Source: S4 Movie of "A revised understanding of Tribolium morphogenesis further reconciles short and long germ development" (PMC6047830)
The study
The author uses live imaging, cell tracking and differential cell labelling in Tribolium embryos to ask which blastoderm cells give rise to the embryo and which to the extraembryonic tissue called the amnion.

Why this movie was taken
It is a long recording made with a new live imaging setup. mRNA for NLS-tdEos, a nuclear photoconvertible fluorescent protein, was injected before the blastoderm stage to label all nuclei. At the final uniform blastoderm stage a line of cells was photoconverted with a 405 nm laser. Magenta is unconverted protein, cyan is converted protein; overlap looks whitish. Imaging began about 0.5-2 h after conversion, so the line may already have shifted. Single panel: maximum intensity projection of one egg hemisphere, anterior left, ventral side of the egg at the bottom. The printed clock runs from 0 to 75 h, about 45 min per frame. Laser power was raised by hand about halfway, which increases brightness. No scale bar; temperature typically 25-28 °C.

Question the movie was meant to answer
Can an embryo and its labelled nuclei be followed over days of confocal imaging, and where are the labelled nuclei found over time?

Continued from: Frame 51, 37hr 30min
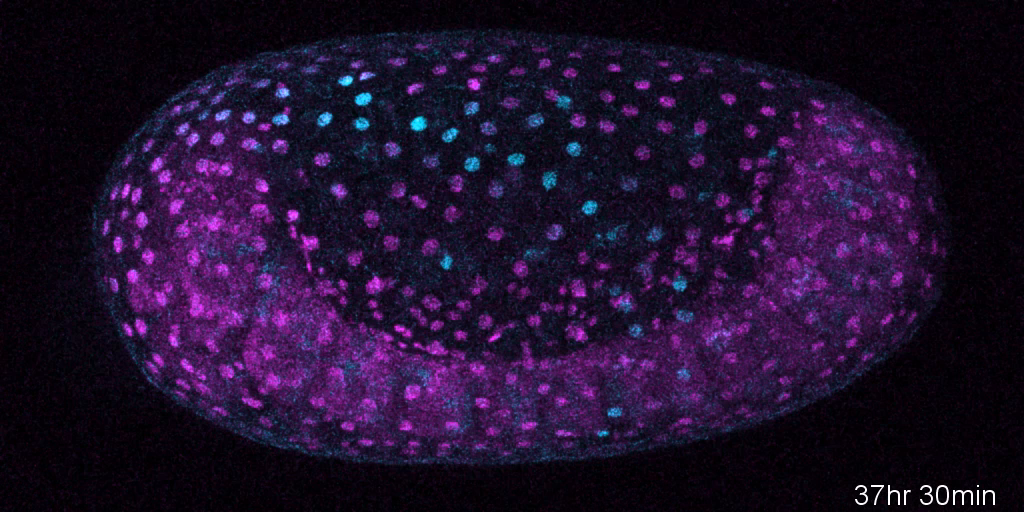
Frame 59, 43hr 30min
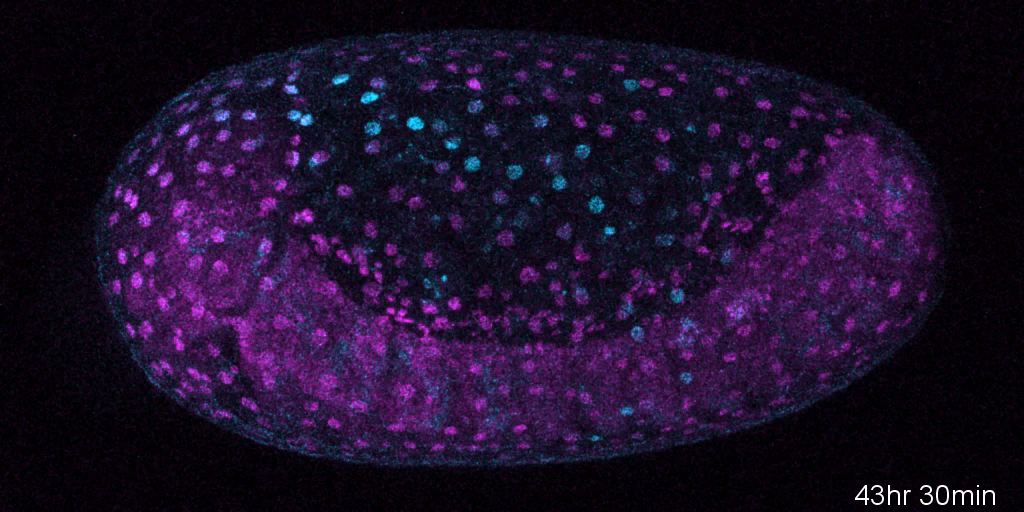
The germband is finishing retraction and compacting into a shorter, thicker body beneath an intact serosa. The dorsal end of the abdomen has slipped further toward the posterior pole while tissue filled the corner between abdomen and trunk, turning a stepped margin into a smooth slope. A furrow now separates head from trunk, with a notch opening ventrally from about 41hr 15min, probably as the head and thorax draw into distinct shapes.

The presumed amnion is crowding. Its scattered nuclei have gathered into a narrower band of often elongated nuclei, mostly after 39hr 45min, leaving a thin nucleus-poor strip beside the anterior trunk. Cell contraction or folding of the sheet could explain this. The trunk margin has risen only slightly, too little to establish dorsal closure.

Serosal nuclei are mostly still, but a few near the head's dorsal edge have drawn together, suggesting local contraction or attachment to tissue below. Converted signal in mid-yolk has become granular, perhaps from a yolk nucleus breaking up.

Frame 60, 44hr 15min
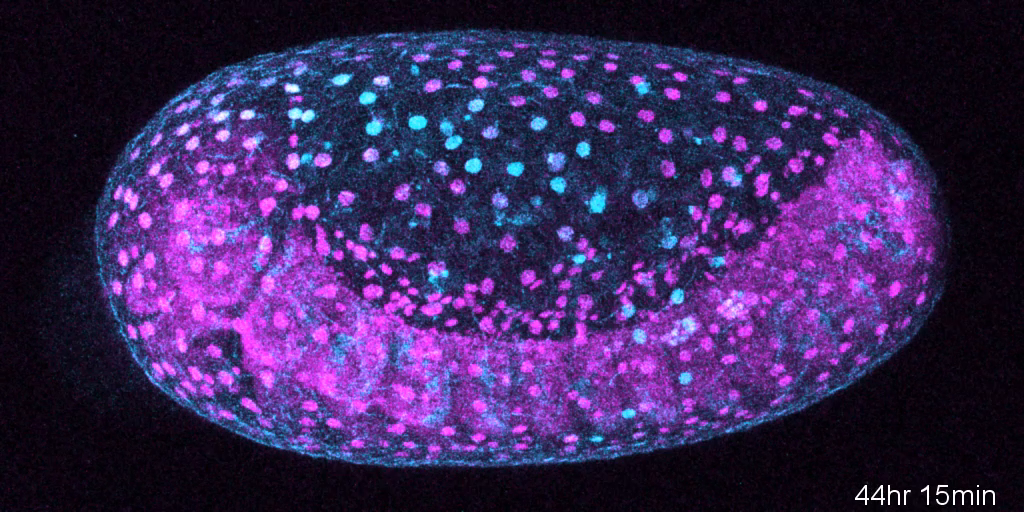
The embryo and its membranes barely changed. Nuclei, yolk and eggshell brighten together, so this reflects the manual laser increase rather than new NLS-tdEos. The serosa is still an intact, stationary sheet, its nuclei holding their places over head, trunk and yolk. Its converted nuclei remain strongly labelled after nearly two days, as expected of long-lived protein in cells that no longer divide.

The presumed amnion is now clearer as a belt of many small, crowded nuclei between trunk and yolk. A few beside the anterior trunk seem slightly farther dorsal and less drawn out into files, but better detection may explain this. The trunk margin has not clearly advanced, so dorsal closure is still not evident.

Converted signal is easier to see in patches along the trunk, supporting persistence of the tag in the embryo, though some may be autofluorescence. Similar granular patches now appear at several places in the yolk, which weakens my suggestion that one marked a yolk nucleus breaking up.

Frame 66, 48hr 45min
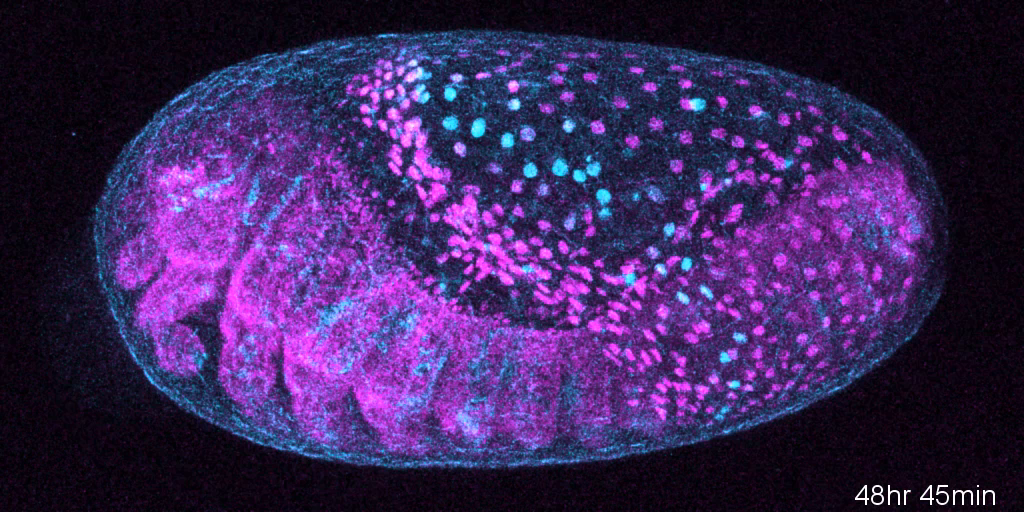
The extraembryonic membranes have opened and the serosa is withdrawing, uncovering the head, thorax and legs. The sheet was still closed on this side at 48hr 00min, but it had already begun to draw in. From about 46hr 30min its nuclei over the head crept rearward and dorsally while those over the abdomen crept forward, as if it were tensing before it gave way; movement of the embryo beneath could contribute. The opening itself fell within the next 45 min. The widely spaced nuclei have cleared from the anterior and much of the ventral trunk, and now crowd into an oblique front, farthest back ventrally. That slant fits rupture in an anterior-ventral cap of amnion, where opening is known to start (PMC4786423), although the tear itself was not captured. Behind the front, the sheet remains continuous over the yolk and abdomen. Its converted nuclei shift toward the rear in order, so the serosa is pulling back as a tissue, probably by its own contraction.

Amnion and serosa are known to withdraw as an apposed bilayer (PMC4786423); here presumed amnion nuclei cannot be told apart within the crowded front. Hazy converted patches persist in the uncovered trunk, so they do not come from overlying serosa; autofluorescence remains possible. Embryonic tissue reaches farther dorsally behind the head, but the mid-trunk margin has hardly advanced.

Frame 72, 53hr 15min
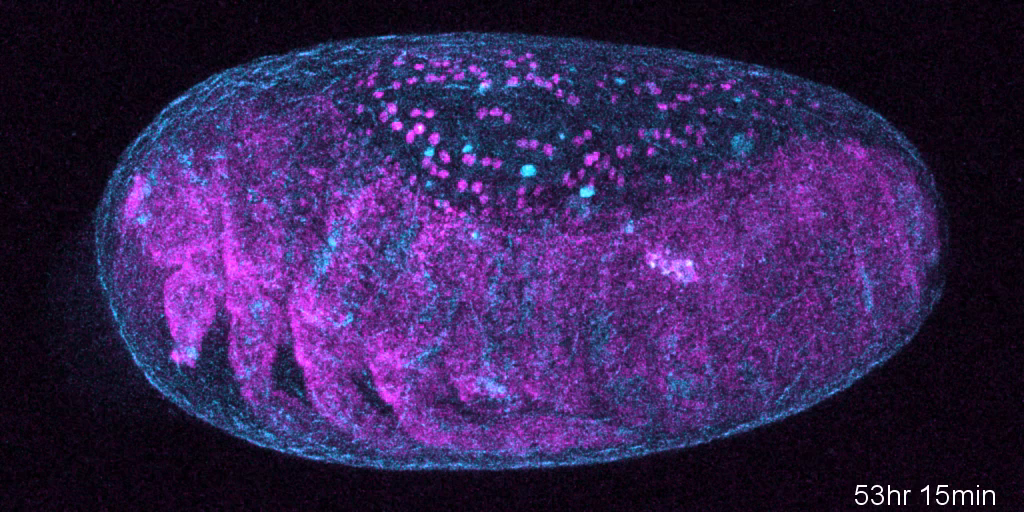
The serosa has finished withdrawing and collapsed into a dorsal mass, and the embryo's flank is now visibly closing over the yolk. By 49hr 30min serosal nuclei had cleared the abdomen and crowded into a dorsal arc; by 50hr 15min this was a compact cap holding few distinguishable converted nuclei. The cap held until about 51hr 00min, then dimmed and thinned away. This fits the known serosal dorsal organ, which sinks into the yolk and degenerates, although sinking itself cannot be seen in projection.

Looser unconverted nuclei trailed the cap and still span the yolk, many in short files. They are probably amnion forming a temporary cover. The few large converted nuclei among them, left outside the cap, may be yolk nuclei.

The mid-trunk margin has climbed dorsally, fastest after 52hr 30min. Serosal pulling may have begun this, but the late advance probably needs amnion contraction or ectoderm spreading.

The uncovered abdomen carries a bright cluster of small nuclei with mixed signal. Two neighbouring groups of them were already visible through the serosa, and by 51hr 45min they form one compact cluster. They may be germ cells gathering into a gonad: *Tribolium* germ cells arise at the posterior blastoderm (PMC6794076), which the converted stripe partly crossed. Without a germline marker this is a guess.

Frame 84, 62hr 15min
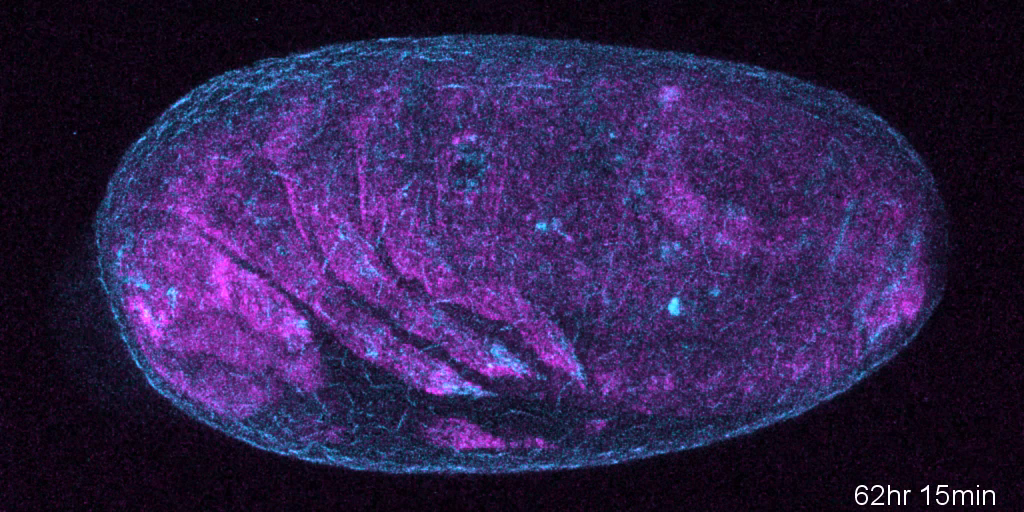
The embryo's flanks are closing dorsally while its trunk rolls and its head tucks the other way. By 54hr 45min the amnion had narrowed to a crowded dorsal strip, and by 55hr 30min it was out of view. The flank's edge rose nearly twice as far as the mixed-signal cluster on the abdomen, so closure is real, probably through amnion contraction and ectoderm spreading. Rolling carried the trunk flank, leg bases and cluster dorsally too, and may explain part of the earlier climb I credited to closure. Meanwhile, between 53hr 15min and 55hr 30min, the front of the head moved ventrally and the mouthparts swung from pointing ventrally to pointing rearward, so the body twisted or flexed at the neck instead of turning as one block. These movements had largely stopped by 57hr 45min. Midline fusion lies out of view.

A round organ with a converted, granular centre, behind the third leg, is probably the first abdominal segment's pleuropodium, a transient embryonic gland. The legs now taper to points, and converted patches near their tips support an ectodermal fate. Late back-and-forth leg shifts may reflect muscle activity, but 45 min sampling cannot show twitching. Bright converted bodies that come and go within the abdomen are probably yolk nuclei, now enclosed. The mixed-signal cluster, my candidate gonad, fades as it rolls to the dorsal edge of view.

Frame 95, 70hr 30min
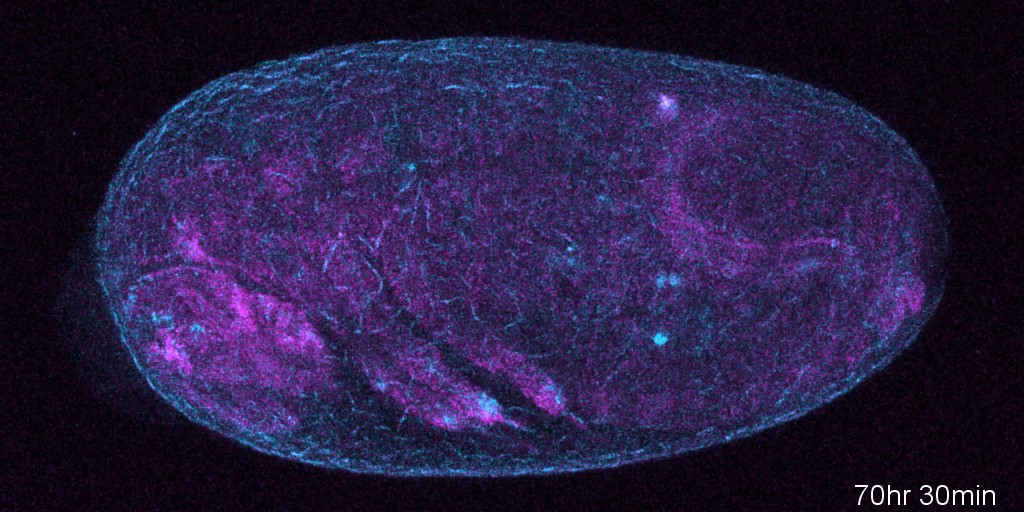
The embryo is now refining a nearly larval body rather than reshaping it. Between 63hr 45min and 65hr 15min the head and leg tips shifted ventrally while the abdomen stayed almost fixed, and the two leading visible legs crowded together. A local twist or muscle contraction fits better than whole-body rolling, though twitching is still unresolved. The head then stands out as a rounded capsule behind a clear groove, and the leg tips carry thin spikes, probably claws. Converted patches remain near those tips. Fine, sometimes branched lines over the thorax could be tracheae or bristles, but wrinkles in overlying membranes look similar.

The pleuropodium faded by 67hr 30min, perhaps degenerating or obscured. A curved, tube-like band sharpens in the abdomen, probably gut, possibly hindgut; nearby converted bodies are probably enclosed yolk nuclei. General nuclear signal declines, consistent with NLS-tdEos loss or developing cuticle. The mixed-signal cluster, now a compact dorsal abdominal spot, brightens modestly after 66hr 45min, so its earlier fading probably owed something to depth or position. Holding its label while the surrounding tissue fades fits cells that divide little, as the suggested germ cells might, but their identity is not shown.

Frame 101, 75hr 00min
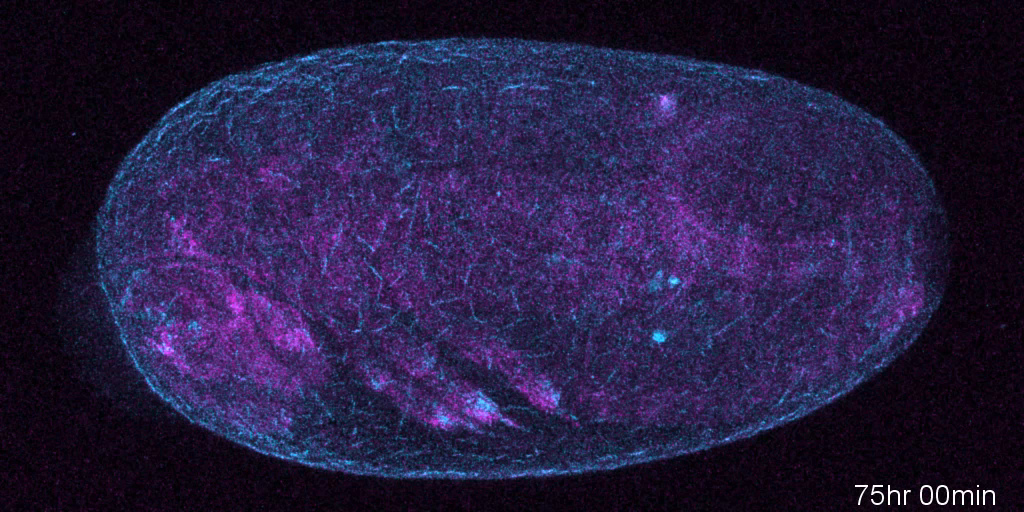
The embryo has settled into a nearly larval form and made no major movement in these last 4.5 hours. The head, legs and abdomen hold their places apart from slight shifts, and hatching has not begun. Either the embryo is quiet or any twitches fall between samples.

Nuclear signal continues to fade in the head and legs, and the gut-like band, clearest near 71hr 15min, becomes diffuse. Loss of NLS-tdEos is likely, since the injected mRNA should be long exhausted, but thickening cuticle, bleaching or gut movement could contribute. Converted patches remain near the leg tips, and compact converted bodies, probably yolk nuclei, persist in the abdomen with only small shifts.

The fine lines also cross the dark gaps around the head and legs, where no tissue is visible, so many are probably wrinkles in overlying membranes rather than the tracheae or bristles I suggested.

The embryo has thus been followed for 75 hours, from serosal spreading to a formed body, with the tag traced into serosa and, probably, embryonic ectoderm; its contribution to amnion remains unresolved.

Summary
In *Tribolium*, the blastoderm gives rise to the embryo and to two membranes, serosa and amnion, which later help close the embryo over its yolk. At 0 h, large anterior nuclei already differ from crowded ventral and posterior ones. By 1.5 h, flattened serosa covered the visible egg and the germ rudiment had left the surface. From 3.75 h the head region, and by 4.5 h the germband, appeared beneath the serosa, shifting and twisting until about 9 h. Limb buds formed from 10.5 h and had become appendages by 18.75 h. The abdomen retracted between about 28 and 43.5 h, while presumed amnion nuclei spread out and then crowded beside the trunk. Serosal nuclei over head and abdomen began creeping toward mid-trunk from about 46.5 h, and the membranes opened between 48 and 48.75 h. The serosa contracted into a dorsal cap by 50.25 h, which thinned away after 51 h, probably sinking into yolk. The flanks then closed while the trunk rolled and the head tucked ventrally, mostly by 57.75 h. By 75 h a nearly larval body lay still, unhatched.

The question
Partly. One embryo was clearly followed for 75 h, through limb growth, retraction, membrane opening and flank closure, so development continued under imaging. Converted nuclei began as a line (0 h). Those in the serosa formed an ordered diagonal (3.75 h) that remained individually recognisable at 44.25 h, until the sheet collapsed. Others lined the germband margin at 6 h, entered limb buds by 12.75 h and appeared as patches in legs and trunk (18.75 h), persisting near leg tips at 75 h. Small converted yolk nuclei probably also persisted, and a mixed-signal abdominal cluster, possibly germ cells, stayed visible from about 40 h to the end. Embryonic nuclei were followed only as groups: they left view around 1.5 h, crowded together, and faded. Amnion contribution and midline closure remain unresolved.

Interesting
1. The embryo moves beneath a nearly still serosa (4.5–9 h), its ends shifting differently. The layers are probably mechanically uncoupled, with yolk contraction or germband elongation driving the movement. Confidence: high for relative movement, low for cause. Test: light-sheet imaging with membrane and actomyosin markers, plus local yolk or germband ablation.

2. Converted cells from the lateral blastoderm reach leg tips (12.75–18.75 h, still visible at 75 h). Some germband-margin cells may therefore be limb ectoderm rather than amnion. Confidence: moderate; patches, not single cells, were followed, and late autofluorescence is possible. Test: convert small cell groups, track them continuously in three dimensions, and stain for limb and amnion genes.

3. Presumed amnion nuclei crowd beside the trunk (39.75–44.25 h), and serosal nuclei creep inward from both ends (46.5–48 h), before the membranes open. The membranes may come under tension before rupture, which the amnion is known to initiate (PMC4786423). Confidence: moderate for both movements, low for purpose; embryo movement could cause either, and attachment of amnion to serosa, known to leave only a dorsal rim distinct, could narrow the belt. Test: image amnion and serosa membranes with myosin, laser-cut each layer to measure recoil, and ask whether opening is delayed or misplaced.

